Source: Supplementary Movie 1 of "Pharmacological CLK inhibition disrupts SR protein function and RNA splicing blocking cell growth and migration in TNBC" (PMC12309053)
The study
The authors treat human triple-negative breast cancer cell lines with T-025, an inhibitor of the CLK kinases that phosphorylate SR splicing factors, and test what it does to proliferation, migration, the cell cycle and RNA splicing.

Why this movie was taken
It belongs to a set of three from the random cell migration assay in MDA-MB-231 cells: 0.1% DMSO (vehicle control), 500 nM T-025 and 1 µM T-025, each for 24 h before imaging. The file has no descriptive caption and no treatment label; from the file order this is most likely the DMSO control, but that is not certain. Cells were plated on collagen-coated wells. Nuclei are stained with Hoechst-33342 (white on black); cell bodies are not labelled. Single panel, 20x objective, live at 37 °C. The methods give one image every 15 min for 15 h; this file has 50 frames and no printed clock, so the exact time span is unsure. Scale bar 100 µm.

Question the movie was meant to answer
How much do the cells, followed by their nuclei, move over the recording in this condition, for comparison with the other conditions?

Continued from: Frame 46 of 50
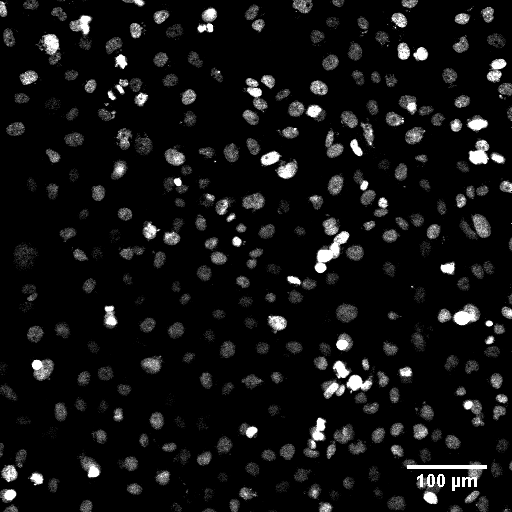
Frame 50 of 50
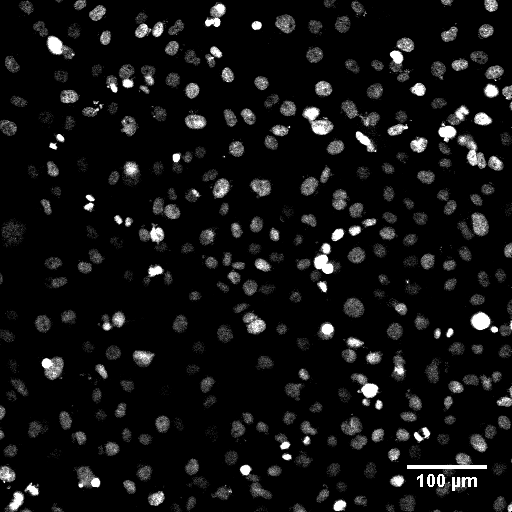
The cells are still dividing and crawling at the end of the recording. At lower right, one cell goes from ragged condensed chromatin to an upright bar, then to parallel bars about 12 and 16 µm apart across it, in successive frames, as expected for metaphase followed by anaphase. Above it, the compact mass from my last note probably also divides: it splits to about 14 µm, then its bodies dim and part to roughly 23 µm as chromatin decondenses. Three or more pairs, mostly at left, have just split to 11–14 µm in the final frame.

Two saturated bodies stay on their nuclei while those move about 13 and 28 µm, further supporting carried or engulfed dead material. The large faint nucleus at the left edge travels about 30 µm, so I generalised too far in linking large nuclei to low motility.

Sustained migration and rapid mitosis fit an untreated population, but only comparison with the T-025 movies can show whether CLK inhibition changes either.

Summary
MDA-MB-231 cells crawl as weakly cohesive individuals. In other work, actin polymerisation advances the front, integrins grip the collagen, and myosin II retracts the rear and helps move the nucleus. Hoechst shows only the nuclei. At the stated 15 min interval, 50 frames span about 12.25 h, or about 15 h if the interval was longer.

From the start, neighbours moved in mostly different directions, and groups formed and dispersed. By about 1.5 h (frame 7) cells had spread into most of the wide gaps. Fast runs alternated with pauses. Probable divisions appeared from about 1.25 h (frame 6), and one was convincing at 4–4.75 h (frames 17–20): a metaphase-like bar split, then the daughter nuclei dimmed and moved apart. Many similar sequences followed to the end, more often in the second half. The quickest went from interphase to anaphase in about 45 min; at least one took about 90 min from condensation. Counted nuclei rose from about 250 to 320, probably through division, with some exchange at the edges. Saturated bodies, probably dead or rounded cells, persisted, and some moved with living nuclei.

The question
The cells move substantially throughout. Automated linking of nuclei gives a median of about 7–8 µm per interval in the first half and 6–7 µm in the second, roughly 24–34 µm/h at 15 min. Other work reports means of about 23 µm/h in collagen and 34 µm/h on plastic for this line [PMC10752880]. Direction persists over an interval or two, and root-mean-square displacement reaches about 50 µm over eight intervals. The quickest selected cells cover 35–55 µm over two intervals, and one 71 µm (frames 5–7).

In the two companion movies, presumably the T-025 doses, the median is only about 1–1.6 µm per interval, eight-interval displacement is about 9–14 µm, nuclear number stays flat, nuclei are larger, and only 1 and 4 candidate dividing pairs were found, against about 70 here. This strongly favours this movie being the DMSO control and fits CLK inhibition suppressing both migration and division. It is one field per condition, the treatments are unlabelled, links can switch between crowded cells, and some candidate pairs are false. The uncertain interval affects all speeds.

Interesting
First, dense, smooth DNA bodies travel with crawling nuclei (frames 33–39, 50). One such cluster faded to specks on a nucleus (frames 39–45) while other saturated bodies stayed bright, so bleaching is unlikely. Cells may engulf and degrade apoptotic neighbours, or merely drag debris that disperses or leaves focus. I am moderately sure of the joint movement, but unsure of uptake. Membrane and lysosome dyes with confocal stacks and caspase staining would distinguish these.

Second, a fast cell in the central gap has a tapered, faint nucleus with a trailing speck (frame 14), yet keeps crawling with a rounder nucleus by frame 28. This could be reversible deformation, or rupture and repair. My confidence is low because defocus could dim it. An NLS-fluorescent protein and a cGAS reporter would reveal leakage, and altering lamin A/C would test nuclear stiffness.

Third, daughters from one probable division separate, approach, then part again (frames 11–16: about 39, 26, then 34 µm). They may turn independently or remain tethered by a midbody bridge. I am fairly sure of the distances, but not the cause. Live tubulin and membrane markers, with bridge cutting by laser, would test this.

